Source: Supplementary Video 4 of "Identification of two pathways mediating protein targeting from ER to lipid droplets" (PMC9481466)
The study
The authors use cultured Drosophila S2R+ cells, given oleic acid to induce lipid droplets, to ask how proteins inserted in the ER reach the droplet surface and what machinery this needs.

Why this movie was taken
It is a photobleaching recovery (FRAP) experiment in a live cell carrying GFP-seipin at the endogenous locus and transiently expressing Halo-GPAT4, a lipid-synthesis enzyme found in the ER and on droplets. Seipin is an ER protein of the complexes where droplets form. Cells had 6-10 h in oleate medium. Left: Halo-GPAT4 (white). Centre: GFP-seipin (white) and lipid droplets (blue). Right: merge, GPAT4 green, seipin magenta, droplets blue. Top row: whole cell, box marking the enlarged area; bottom row: that area. GPAT4 is bleached at 00:00. Clock in mm:ss, from -01:30 to 10:00, about 30 s per frame judging by the clock and frame count. Spinning-disk confocal. Scale bars 5 µm (top), 1 µm (bottom).

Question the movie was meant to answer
After GPAT4 on a droplet is bleached, does its signal return, and if so where, relative to seipin?

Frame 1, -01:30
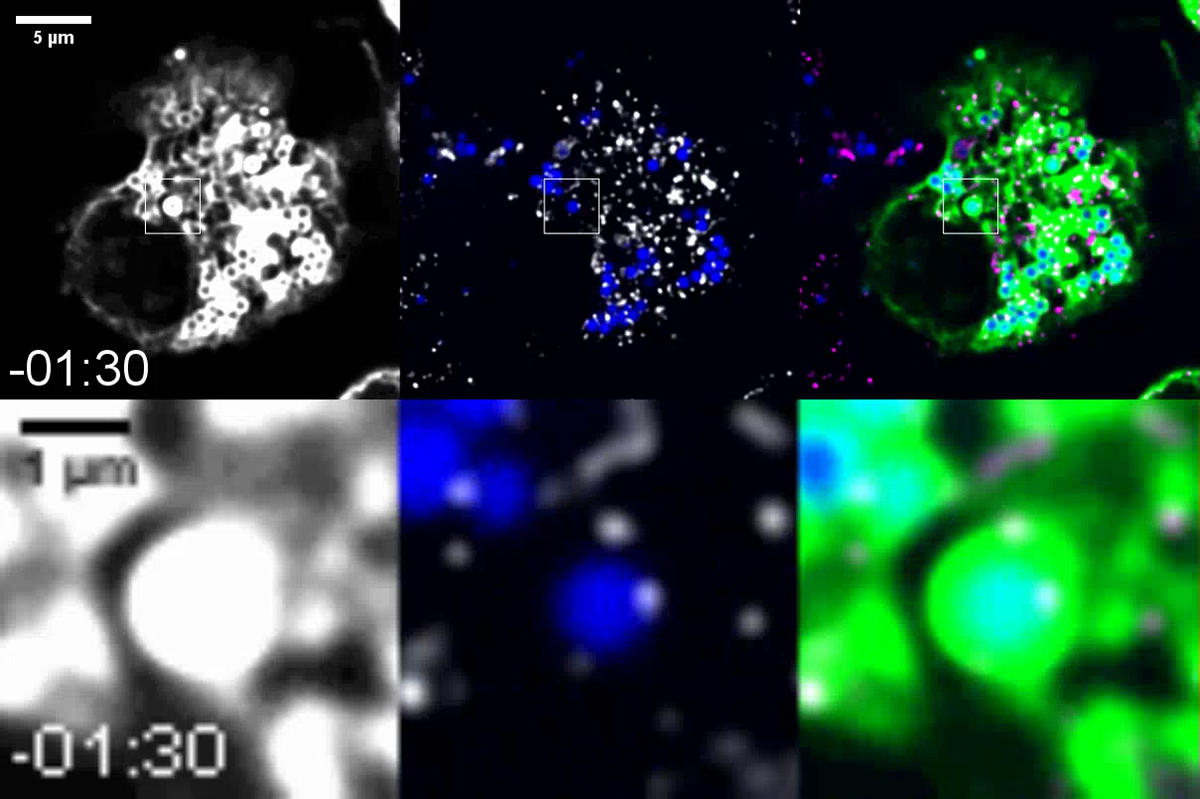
The cell is storing oleate as triacylglycerol in lipid droplets, each an oil core covered by a phospholipid monolayer. GPAT4, which catalyses the first step of glycerolipid synthesis, is known to enter the ER bilayer through a hydrophobic hairpin that also fits a monolayer, so it can move onto droplets wherever the two membranes are continuous. Seipin oligomers sit in the ER at the necks where droplets form, and are an obvious candidate doorway.

Before bleaching, GPAT4 has already accumulated on droplets: it rings many of them, while a fainter pool marks the ER network and the rim around a large dark area, probably the nuclear envelope. The chosen droplet stands somewhat apart from its neighbours and is heavily loaded; its GPAT4 coat looks like a filled disc because the display is saturated. One seipin focus lies at the edge of its oil core and another near the border of the GPAT4 signal, so at least one seipin-marked contact is plausible, though proximity alone does not prove a connection.

Bleaching will erase this coat's fluorescence without removing the protein. Any returning signal must come from unbleached GPAT4 elsewhere, probably the ER, and where it first appears relative to seipin could reveal the entry site.

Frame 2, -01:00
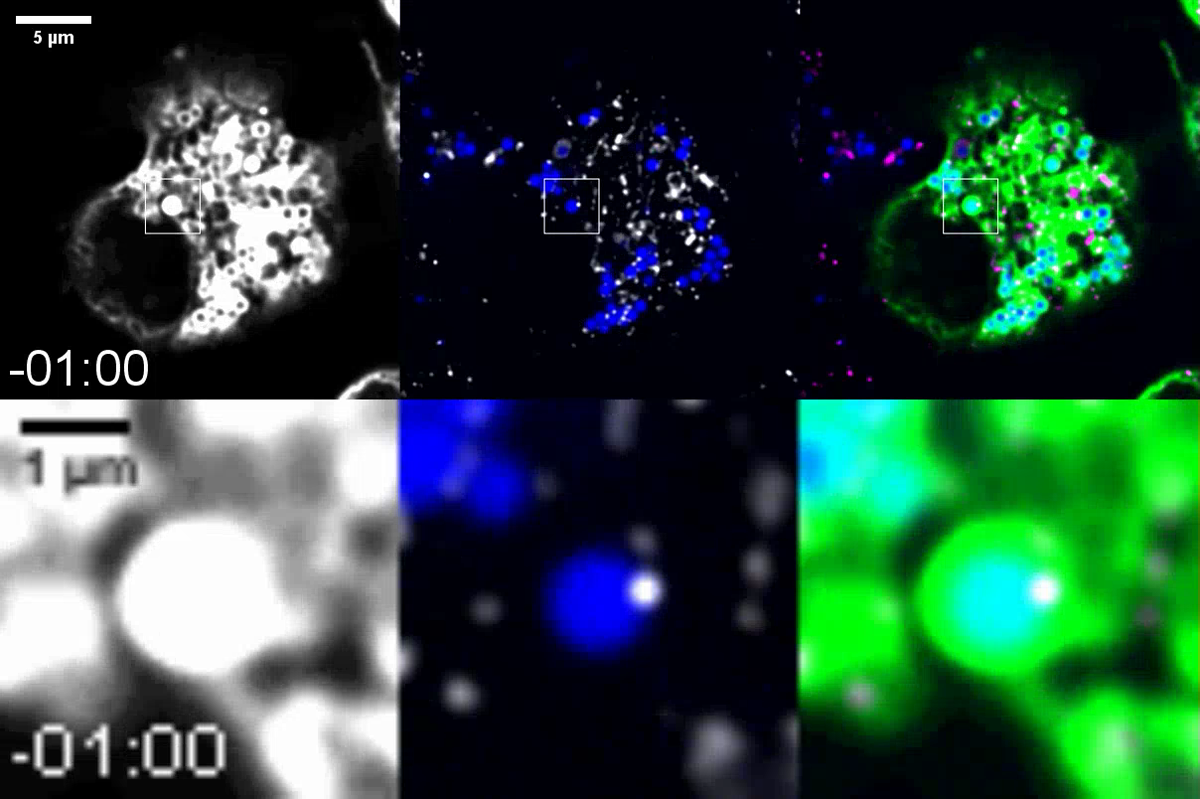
The droplet keeps its seipin partner while the ER around it rearranges. The seipin focus at the edge of the oil core stays on the same side across these 30 s, whereas most neighbouring foci shift, and the elongated seipin structure beyond the droplet is no longer recognisable. Staying with the droplet in a moving network favours a physical attachment over a chance overlap. The focus also looks brighter, but a small focal shift could do that as easily as more seipin gathering there. The second focus, near the GPAT4 border, has faded, so it is the weaker candidate for a stable contact.

GPAT4 still saturates the coat, so no net gain or loss can be read. Its outline now bulges on the seipin-bearing side, somewhat away from the focus itself, toward a bright patch that was separate before. This is probably ER drawn against the droplet, though blur cannot distinguish touching membranes from continuous ones.

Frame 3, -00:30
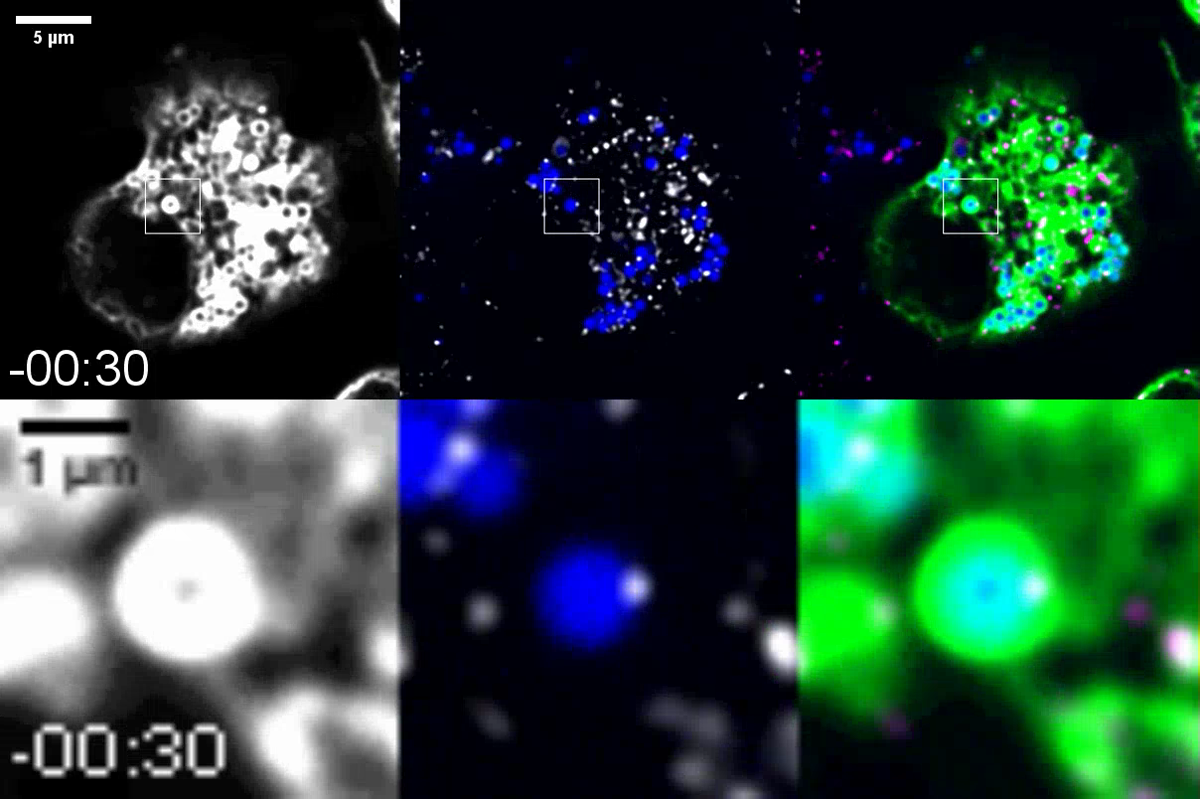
GPAT4 now shows itself as a coat on the droplet's monolayer: a small dim spot has opened at the centre of the oil core, where a hydrophobic-hairpin enzyme should be absent. This supports the earlier reading that the filled disc was a saturated shell. The enzyme has probably not moved; a slightly different focal level or mild signal loss from imaging would reveal the centre equally well.

Seipin remains at the same edge of the core for a third frame, strengthening the case for a lasting attachment. Its focus is dimmer again, so the earlier brightening was probably not seipin recruitment. The weaker candidate near the GPAT4 border is gone. Another focus, beside a neighbouring GPAT4-rich structure, also barely moved, so persistence alone cannot prove a membrane bridge.

The coat's bulge has shrunk to a faint tail, as expected if mobile ER had only pressed close or passed through focus. The seipin focus is therefore the steadier landmark for judging recovery.

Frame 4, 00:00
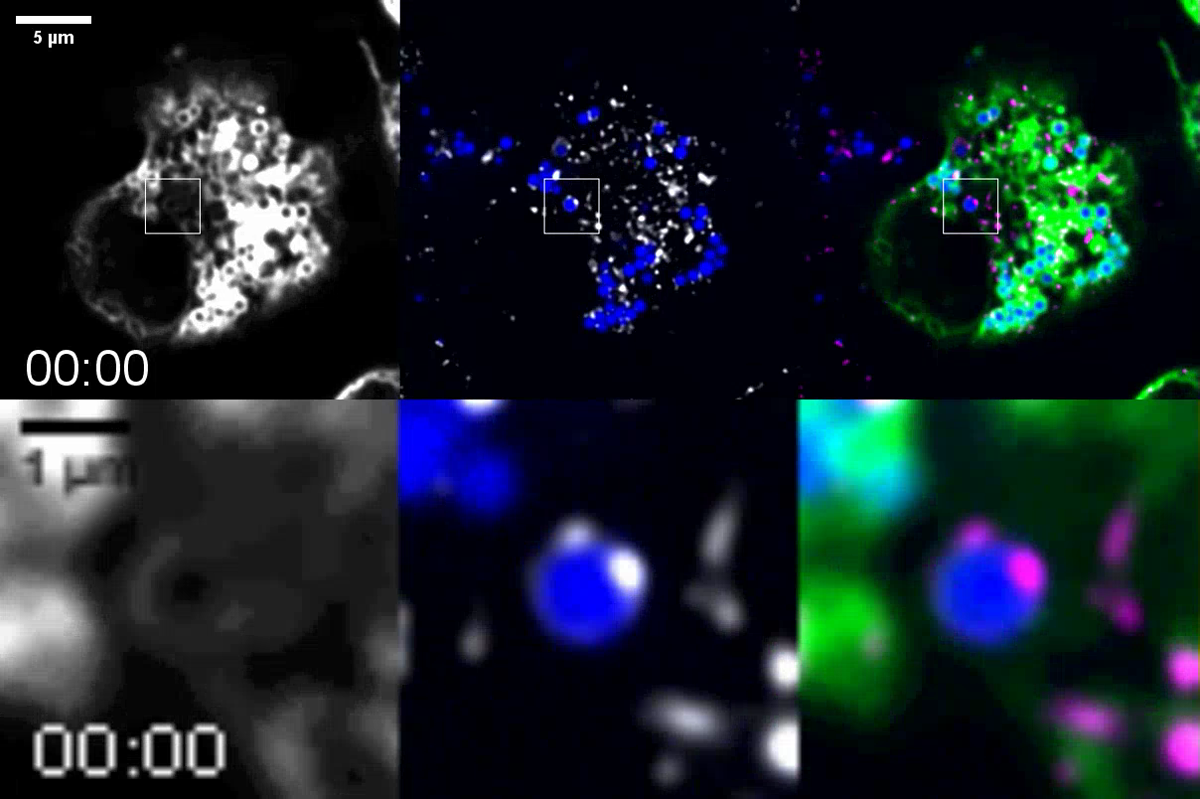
The bleach has reset the GPAT4 on this droplet without disturbing the droplet itself. The coat has fallen from saturation to a faint trace, while the oil core keeps its size and nearly its place, with seipin still at its edge. The bleached GPAT4 is presumably still in the monolayer, so visible recovery will require exchange or added binding capacity, not merely an empty surface.

GPAT4 in the adjacent ER has darkened too, to roughly half within about 3 µm and progressively less out to about 5 µm, while the far side of the cell loses under a tenth. The local ER must therefore refill from unbleached ER before it can supply the droplet fully. A weak crescent of GPAT4 lies on the side away from the main seipin focus; this is most simply incomplete bleaching, not an entry site.

The main seipin focus stays within a few degrees of its earlier place on the edge. Its brightening is not evidence of recruitment: a faint haze in the seipin image appears around the whole droplet at the same moment, while seipin across the rest of the cell is unchanged, so it is probably an optical by-product of bleaching the dye. A second, weaker focus now touches the core and may be a real new neighbour.

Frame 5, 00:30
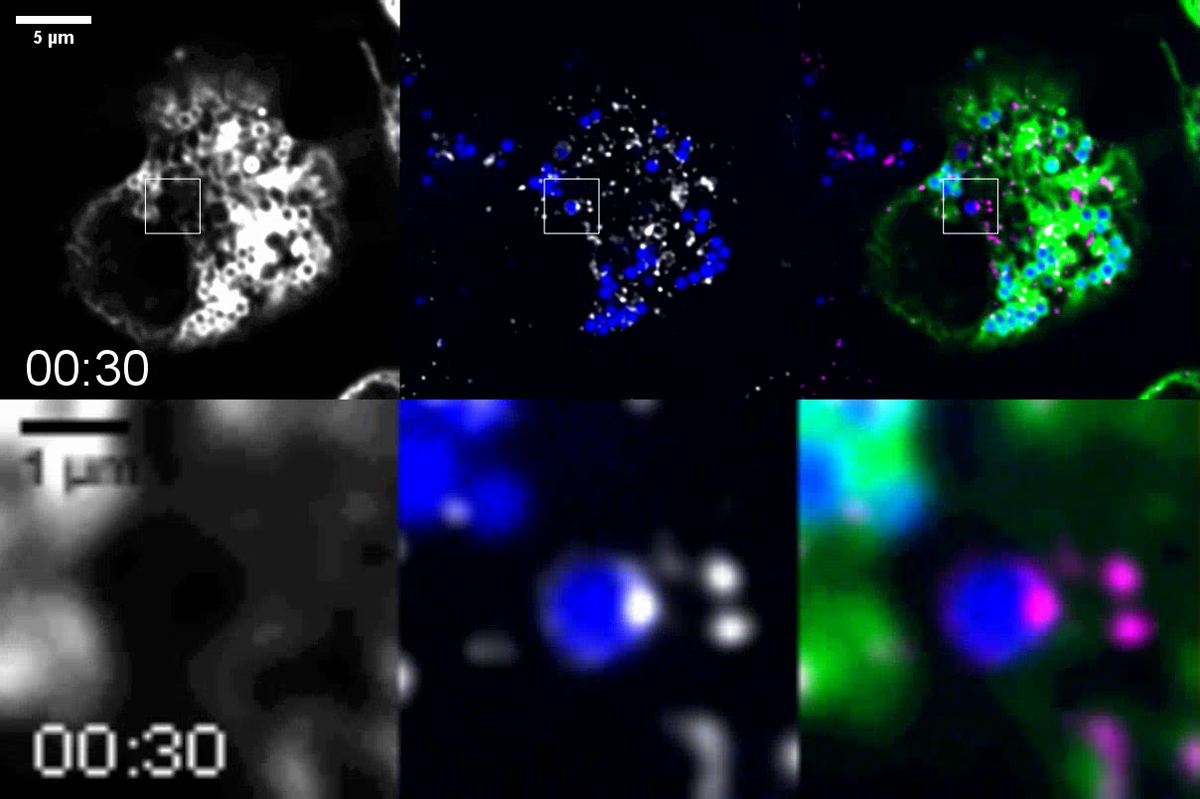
GPAT4 has not begun to return to the droplet. Thirty seconds after the bleach, the oil core sits in a patch darker than before, and the only signal beside it is faintly labelled ER along the seipin-bearing half, strongest a little away from the focus. That is ER next to the droplet, not a labelled spot on its surface.

The delay does not yet single out a slow ER-to-droplet step. GPAT4 diffuses slowly in the ER of these cells, with an apparent coefficient of about 0.035 µm²/s (PMC3913038), so a bleached area several micrometres wide should need about a minute or more to refill, and the ER around the droplet is still dark. Limited supply is enough to explain an unlabelled surface at this stage.

The weak crescent has gone, so this darker surface is a better baseline than the one I took at 00:00. Residual unbleached GPAT4 may have spread through the monolayer, or a scrap of ER may have left focus.

The main seipin focus stays on the droplet as the droplet shifts by about a quarter of a micrometre, which strengthens the case for attachment. The second focus is gone, so it was probably a transient neighbour. Two compact foci now lie nearby without touching the core.

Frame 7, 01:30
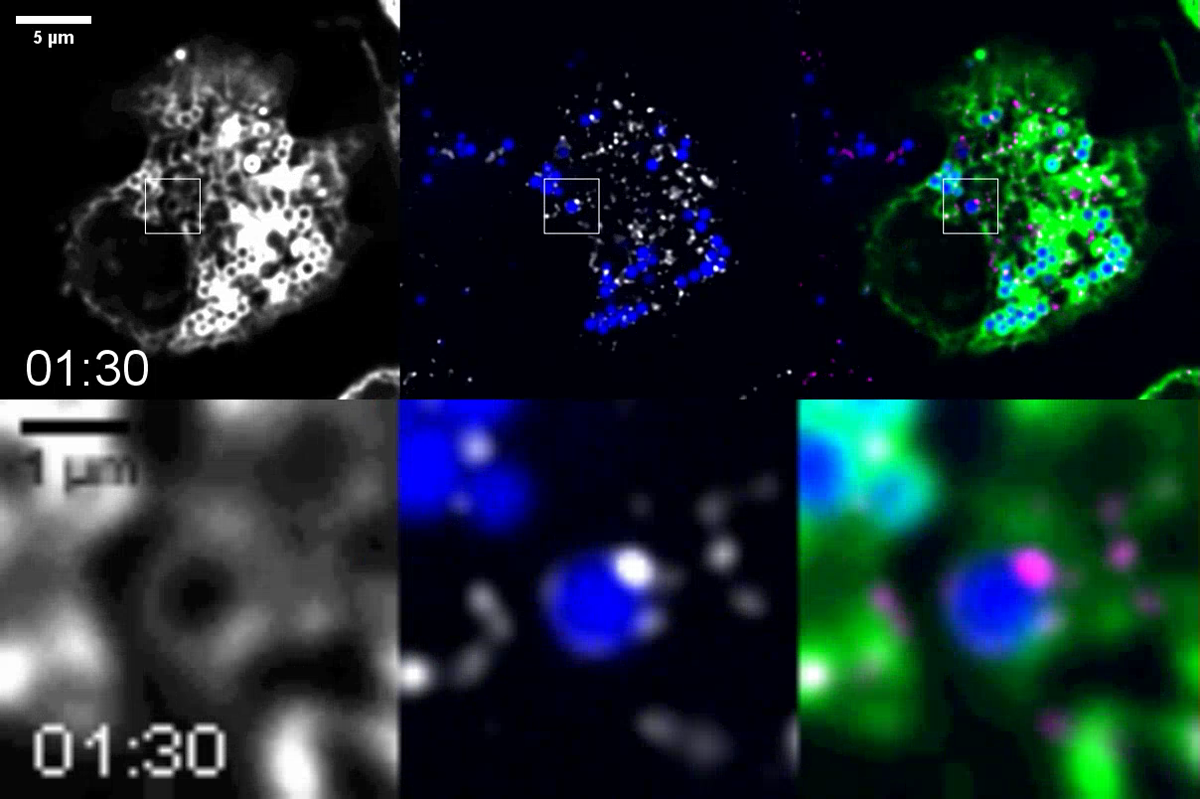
GPAT4 is returning to the surrounding ER and, faintly, to the droplet. By 01:00 the ER on the seipin-bearing side had regained signal while the opposite side of the droplet stayed dark. Now a dim GPAT4 ring encloses the oil core and leaves its centre dark, as expected for enzyme entering the monolayer. Away from one bright patch, the ring is no brighter than nearby ER, so a wrap of ER around the droplet could produce much of it. The ER itself is only about half refilled, so supply probably still limits what the droplet can gain.

Seipin on the droplet has rearranged. At 01:00 it is smeared along one side of the edge, with one peak on each side of where the single focus sat; by 01:30 these are a bright focus about 45 degrees around from the earlier site and a weaker one about 30 degrees the other way. The bright one, which I follow as the main focus, may be the original carried round by rotation, but either could be the original, so a single unbroken attachment is not shown.

The strongest GPAT4 patch lies near the weaker focus. It does not yet mark an entry site: proteins should spread over a droplet this small within seconds, so a lasting bright side more likely reflects overlapping ER.

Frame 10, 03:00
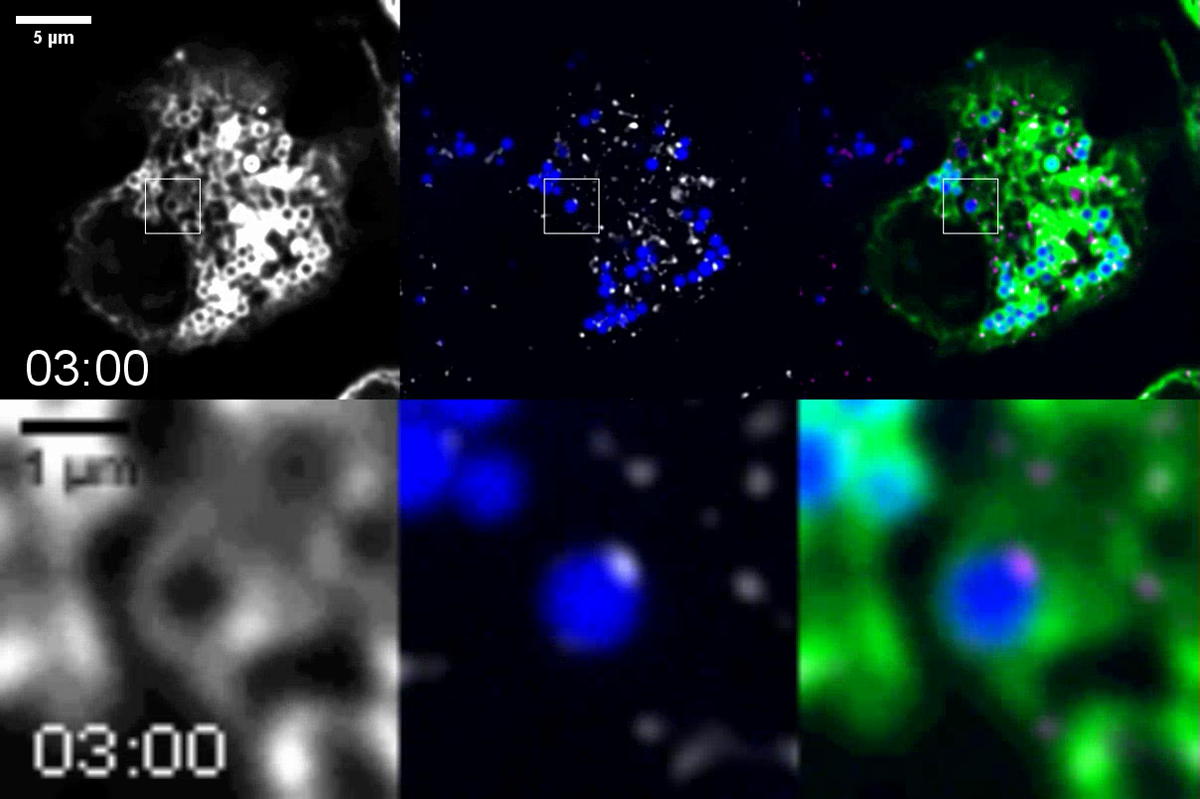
GPAT4 is slowly refilling the droplet surface and the nearby ER together. The ring around the oil core is modestly brighter and more complete than at 01:30, but on the side free of overlap it still only matches the surrounding ER, and it remains far below the saturated coat before bleaching. The droplet has therefore not regained its enrichment over the ER, and some of the ring could still be ER wrapped around it.

GPAT4 also brightens beside the main seipin focus at 02:00-02:30, then dims there by 03:00. A rise that reverses within 30-60 s while the rest of the ring holds is more like ER passing close than enzyme building up at an entry point.

The brightest GPAT4 patch persists and strengthens beside the droplet, well around from the main seipin focus. The weaker seipin focus near it is barely visible by 02:30, so the patch does not depend on a visible focus, and local ER is the simplest reading.

The main seipin focus dims, as seipin does across the cell, but stays on the same part of the core from 01:30 while surrounding foci move or disappear. It remains a good candidate contact. The lack of a lasting GPAT4 peak there does not rule it out, because incoming enzyme could spread around the monolayer between frames.

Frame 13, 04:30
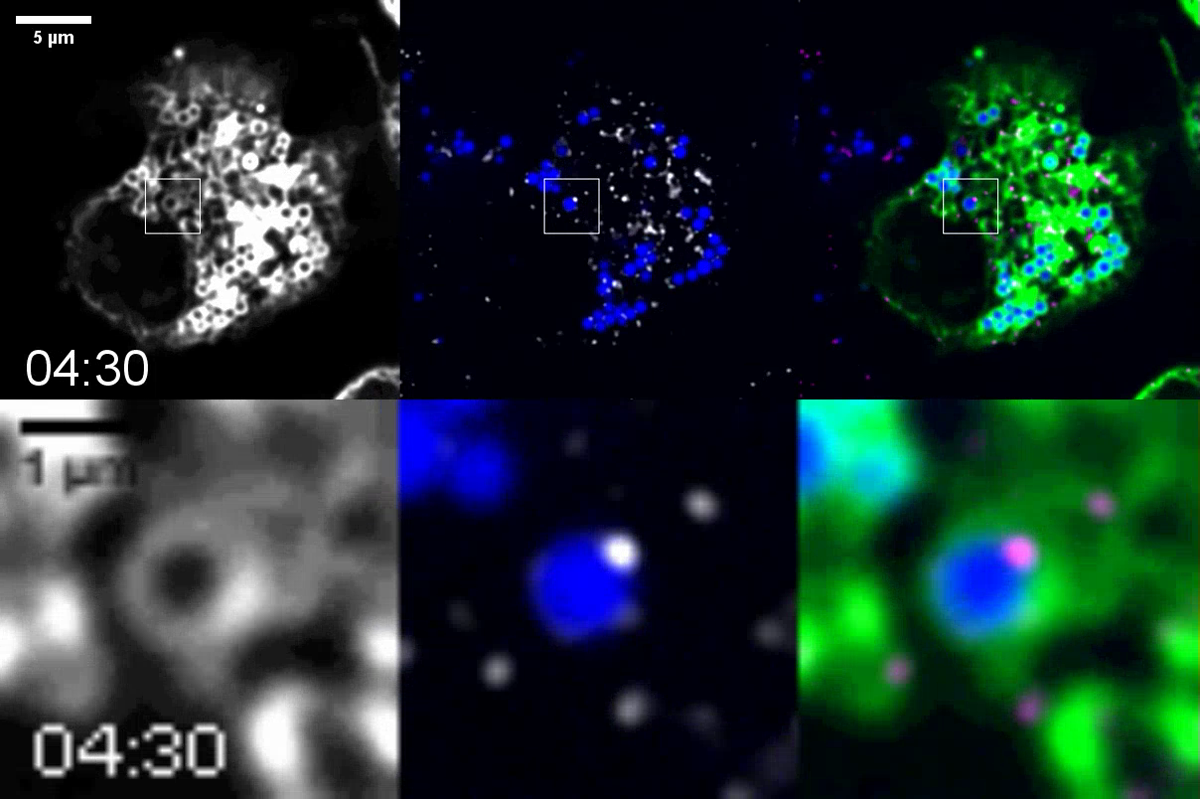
GPAT4 is continuing to return to the droplet, slowly enough that transfer onto the monolayer now looks more limiting than ER supply. By 04:00 the enzyme forms a more continuous ring around the dark oil core, and at 04:30 this ring stands out slightly from the ER beside it. Because it follows the droplet as it shifts, true surface GPAT4 is now more likely than a chance overlap of ER, although a close ER wrap is still possible. The coat remains far below its pre-bleach level.

The brightest GPAT4 has changed from a patch beside the droplet to an arc along its flank, reaching toward the main seipin focus. That weakens my reading of it as purely local ER, but its peak still lies to one side of seipin.

The main seipin focus stays attached and brightens by 03:30. Another seipin structure approaches from above, nearly touches at 04:00 and is gone by 04:30, probably as passing ER; the main focus brightened before that near-contact, so merging does not explain it.

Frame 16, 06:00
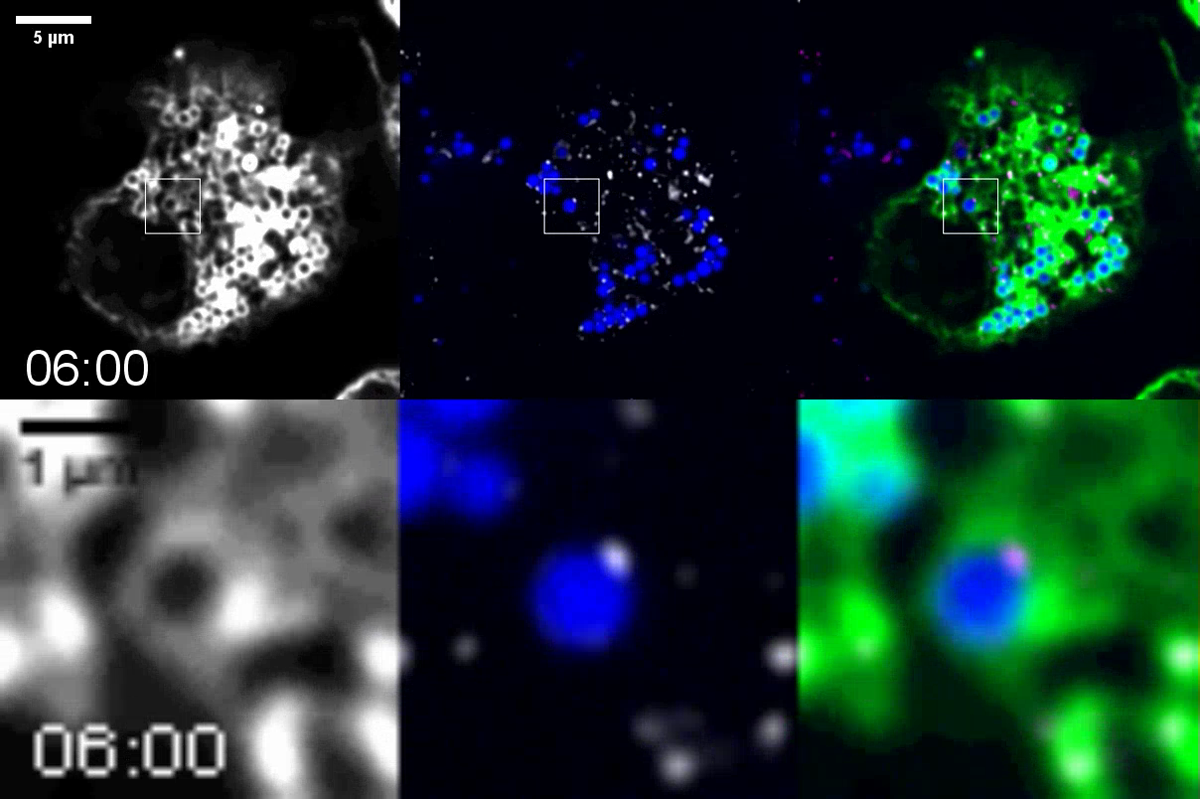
GPAT4 continues to gather beside the droplet more than it spreads over it. The arc along the flank has condensed into a compact, near-saturated patch by 05:00 and stays there through 06:00. The ring as a whole gains almost nothing, and the ER beside it has levelled off too: the droplet side facing the GPAT4-poor gap dims slightly, while the side near the main seipin focus brightens along with adjoining membrane. The slight lead of ring over ER that I noted at 04:30 has therefore not grown, and recovery appears to be stalling. Enzyme free in the monolayer should even out within seconds, so the patch is probably a GPAT4-rich piece of ER pressed against the droplet. A bound pool held at a contact is also possible.

A weak seipin focus, faint at 04:30, is clear beside this patch at 05:00 and nearly gone by 05:30. Seipin was seen near this spot at 01:30 too, so it may be a second contact moving through focus. The main focus stays attached but dims by 06:00, without a matching GPAT4 peak; seipin dims across the cell in the same frame, so this need not be a local loss.

